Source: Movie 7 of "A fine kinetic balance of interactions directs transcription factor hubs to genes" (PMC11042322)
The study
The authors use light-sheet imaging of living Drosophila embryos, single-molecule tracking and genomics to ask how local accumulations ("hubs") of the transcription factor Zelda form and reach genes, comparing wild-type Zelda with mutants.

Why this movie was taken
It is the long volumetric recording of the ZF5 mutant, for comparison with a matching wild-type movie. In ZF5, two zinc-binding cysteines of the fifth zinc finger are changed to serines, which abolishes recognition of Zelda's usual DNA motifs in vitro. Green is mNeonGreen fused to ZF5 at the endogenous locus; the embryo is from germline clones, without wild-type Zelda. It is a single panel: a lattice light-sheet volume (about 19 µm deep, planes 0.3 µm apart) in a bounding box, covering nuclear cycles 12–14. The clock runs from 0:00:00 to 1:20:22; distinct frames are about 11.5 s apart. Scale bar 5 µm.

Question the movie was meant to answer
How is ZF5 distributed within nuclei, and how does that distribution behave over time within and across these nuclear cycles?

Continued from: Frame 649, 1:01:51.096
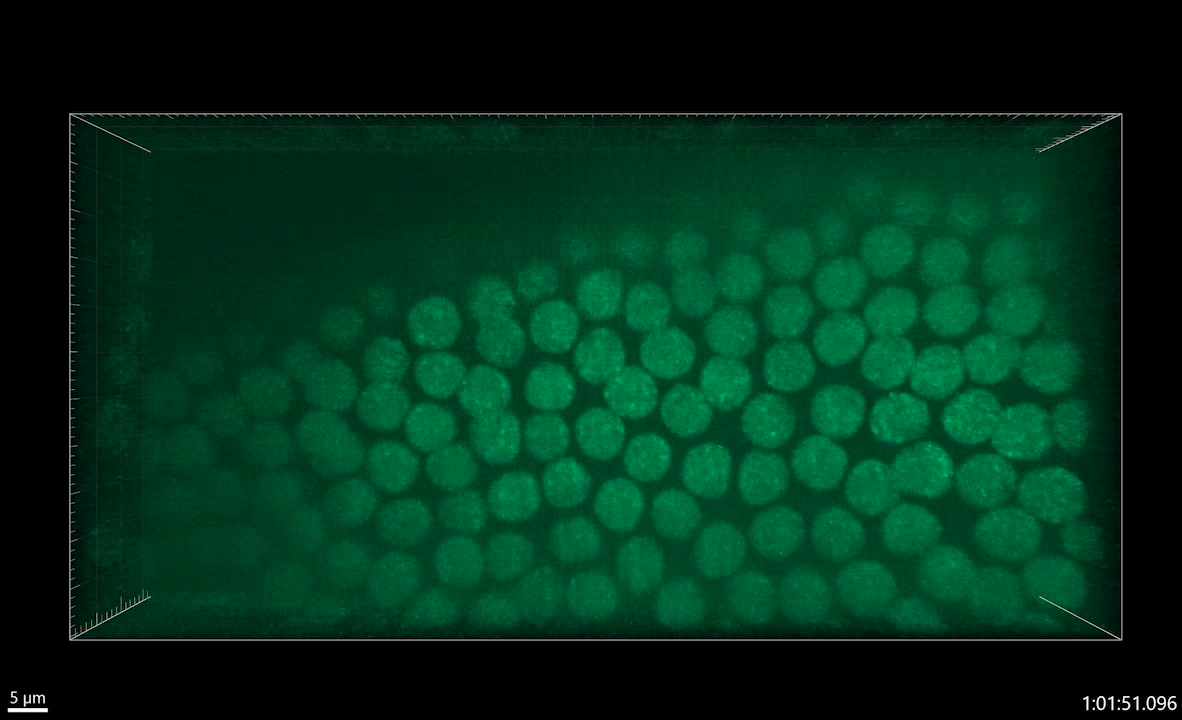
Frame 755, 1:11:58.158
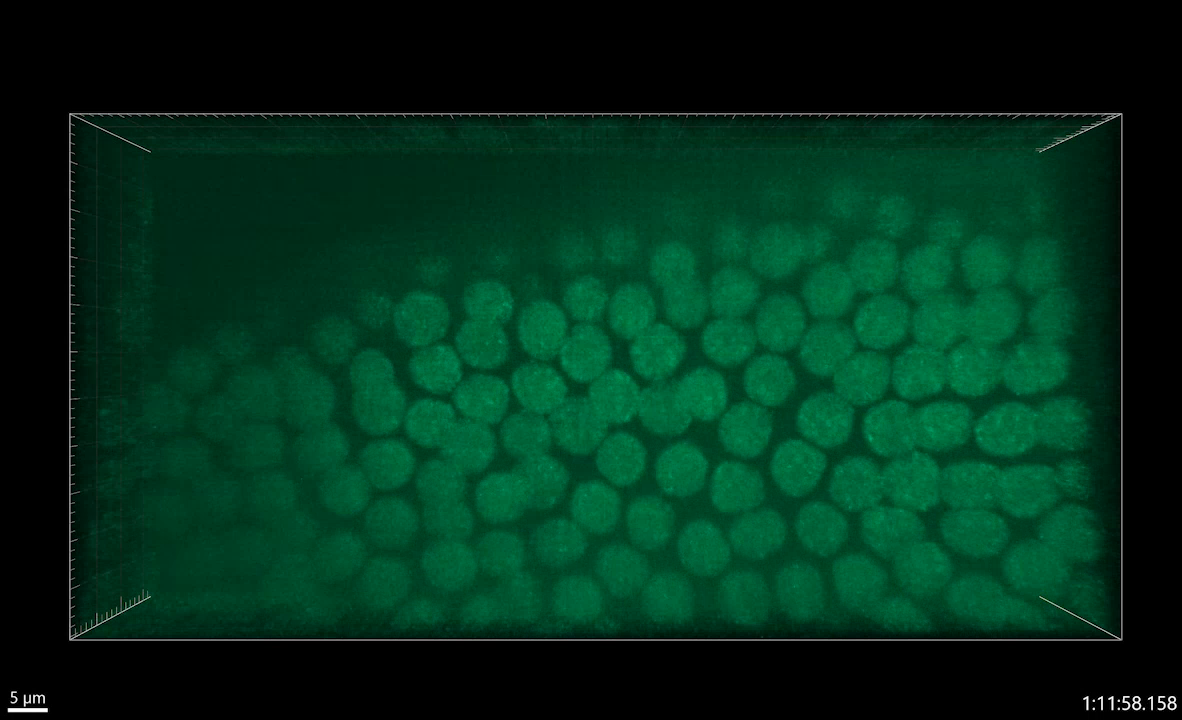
The cycle-14 nuclei remain in prolonged interphase, more than 28 minutes after re-forming, and still retain ZF5 without synchronous leakage. This interphase now far exceeds the roughly 17-minute one before, strengthening the cycle-14 assignment and showing that long-term nuclear retention does not need normal motif recognition. Nuclear width stays near 7 µm, while ZF5 dims modestly, through dilution, falling supply or bleaching. The gaps between nuclei are no longer as dark as early in this cycle, probably because crowded, deeper nuclei add out-of-focus light, though some ZF5 could be accumulating in the cytoplasm.

Puncta recur rather than build up. They are distinct in many nuclei at 1:05:17, and one nucleus gains a few bright spots at 1:08:43 that are not apparent about two minutes earlier or 90 seconds later. Sites that stay bright for a minute are now uncommon. By 1:11:58 most nuclei look smoother with only faint puncta; clustering is probably weakening, but lower signal would also hide it.

Cortical stretching has ended: mid-field nuclei creep only about 2 µm toward the dimmer end. More neighbours overlap in view, including a dim nucleus among brighter ones, probably because nuclei sit at different depths rather than fusing.

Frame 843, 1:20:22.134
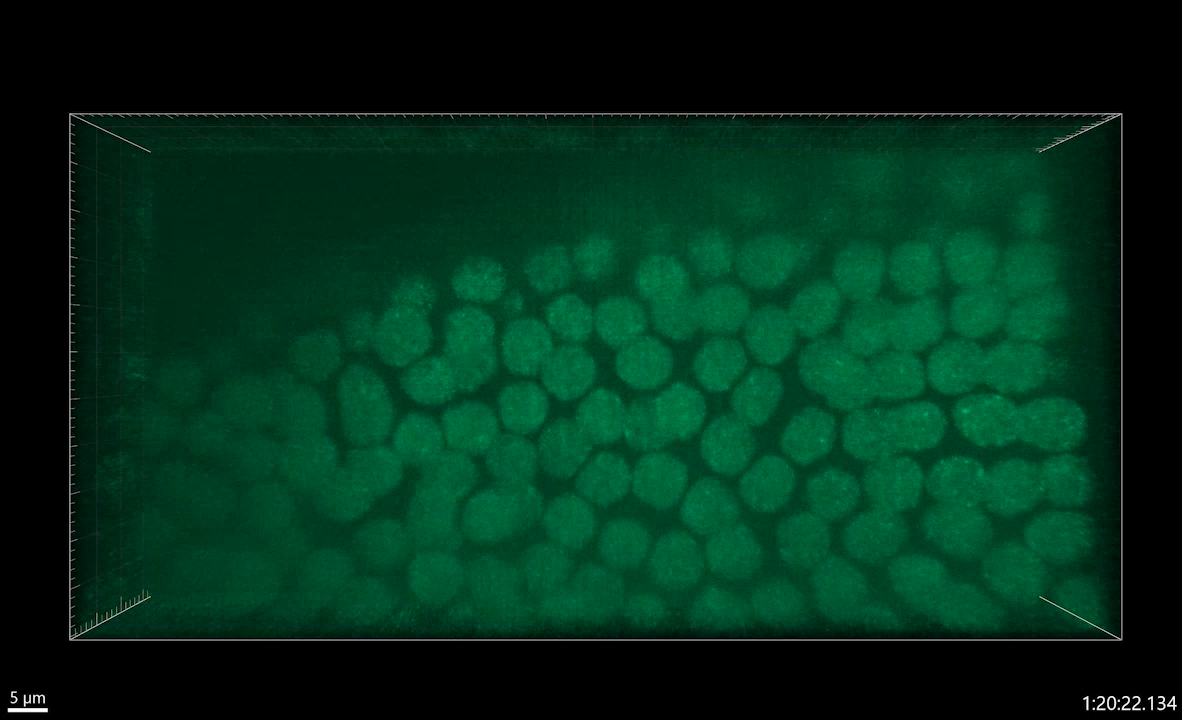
The cycle-14 nuclei stay in prolonged interphase to the end of the recording, nearly 37 minutes after re-forming, and still hold ZF5 above the cytoplasm. Their width remains around 7 µm, and ZF5 dims only a little more here. Since early in this cycle, however, the contrast between nuclei and the gaps around them has fallen by about a third, through dimmer nuclei and brighter gaps; dilution, falling supply, bleaching and blur from crowded nuclei could all contribute. Long nuclear retention still needs no normal motif recognition. A few nuclei become more oval or angular, probably through crowding or tilt as cell membranes grow in, which this marker cannot show.

Clustering stays weak and changeable. One mid-field nucleus shows a bright edge patch at 1:17:30 that is not evident about 80 seconds before or 90 seconds after; by 1:20:22 its neighbours are mostly smooth, while puncta persist toward the brighter end. The smoother look at 1:11:58 was therefore not the end of clustering. Protein partners or residual chromatin binding might sustain it, but only the matching wild-type movie can show how much motif recognition normally adds.

Mid-field nuclei drift together by about 3 µm.

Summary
Nuclei in a syncytial embryo share one cytoplasm and take up maternally supplied ZF5 each time they re-form after mitosis. The recording opens in late interphase, probably of cycle 11. ZF5 spreads through the cytoplasm from about 0:03–0:04 and is nuclear again by 0:08:46. That roughly 8-minute interphase, probably cycle 12, ends near 0:16:30. Small, patchy nuclei are refilled by 0:20:59, and a roughly 17-minute interphase, probably cycle 13, ends near 0:38, as a wave that crosses the field in about half a minute. Nuclei reappear in the same order from 0:43:31, and no further division occurs by 1:20:22, as expected for cycle 14.

After each division nuclei expand while importing ZF5, and total nuclear ZF5 rises. Coarse early patches become a finer mottle, probably as chromatin decondenses, with small puncta over a mostly diffuse pool. Puncta are most prominent in cycle 13, three to five minutes after nuclei re-form, then thin out towards mitosis. In cycle 14 the nuclei retain ZF5 for nearly 37 minutes, but their contrast with the gaps between them falls by about a third, through dilution, falling supply, bleaching or blur from crowding. The cortex draws nuclei together after divisions, then spreads them, as known for wild-type embryos (PMC8641897).

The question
Largely answered. ZF5 is clearly nuclear in interphase, mostly diffuse and finely mottled, with small puncta in many nuclei (0:25:11, 0:49:15). It is released at each mitosis without visible chromosome labelling (0:18:19–0:19:39, 0:39:42–0:42:22), then re-imported (0:08:46, 0:20:59, 0:45:03). Nuclear enrichment therefore does not require normal motif recognition, and some local clustering survives. Many puncta are brief, but others stay at or return to one place: in mid cycle 13 most nuclei have such a site for a minute or more, and a few keep one for seven minutes or longer (0:24:49–0:32:04), beyond what chance recurrence gives. In cycle 14 sites lasting minutes are fewer, and puncta are faint by the end. None grow into larger bodies. In the study's side-by-side recordings, ZF5 nuclei show fewer distinct accumulations than wild-type ones, roughly half as many in cycle 14, so clustering is reduced, not abolished; differing image settings limit that number. Binding and genomic targets are not reported, and chromatin texture may contribute.

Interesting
1. Compact bodies keep ZF5 while neighbouring nuclei lose it in the first two mitoses. They could be damaged nuclei leaving the cortex. Similar bodies stay bright through mitosis in the matching wild-type movie, so they are probably not specific to the mutant. Confidence is moderate that they are out of step, low on cause. Imaging histone and lamin markers deeper would test this.

2. Some cycle-13 spots hold one place for minutes, whereas wild-type Zelda clusters are reported as abundant and too short-lived to follow (PMC10415302). They might be histone locus bodies, which stay active when Zelda is depleted, or chromatin held by other partners. Confidence is moderate that sites persist, low on identity. Co-imaging a histone locus body marker would test it.

3. Puncta thin at 0:37:24–0:38:10, while nuclei are still outlined and starting to leak. In the wild-type movie, by contrast, nuclei still look mottled as they empty, matching a report that Zelda stays on chromatin until late prophase (PMC6307861). Motif recognition may hold wild-type Zelda on condensing chromatin. Confidence is low to moderate, since brightness and noise differ. Faster imaging with histone and envelope-permeability markers in both would test this.

4. Late cycle-14 nuclei are unevenly packed, and several look joined or elongated (1:20:22). Overlap in depth is likeliest, and nuclei also overlap late in the wild-type movie; failed spacing or cellularization is possible, since embryos lacking maternal Zelda are known to cellularize poorly. Confidence in a defect is low. Membrane and lamin markers, with three-dimensional segmentation against wild type, would distinguish overlap, fusion and missing membranes.

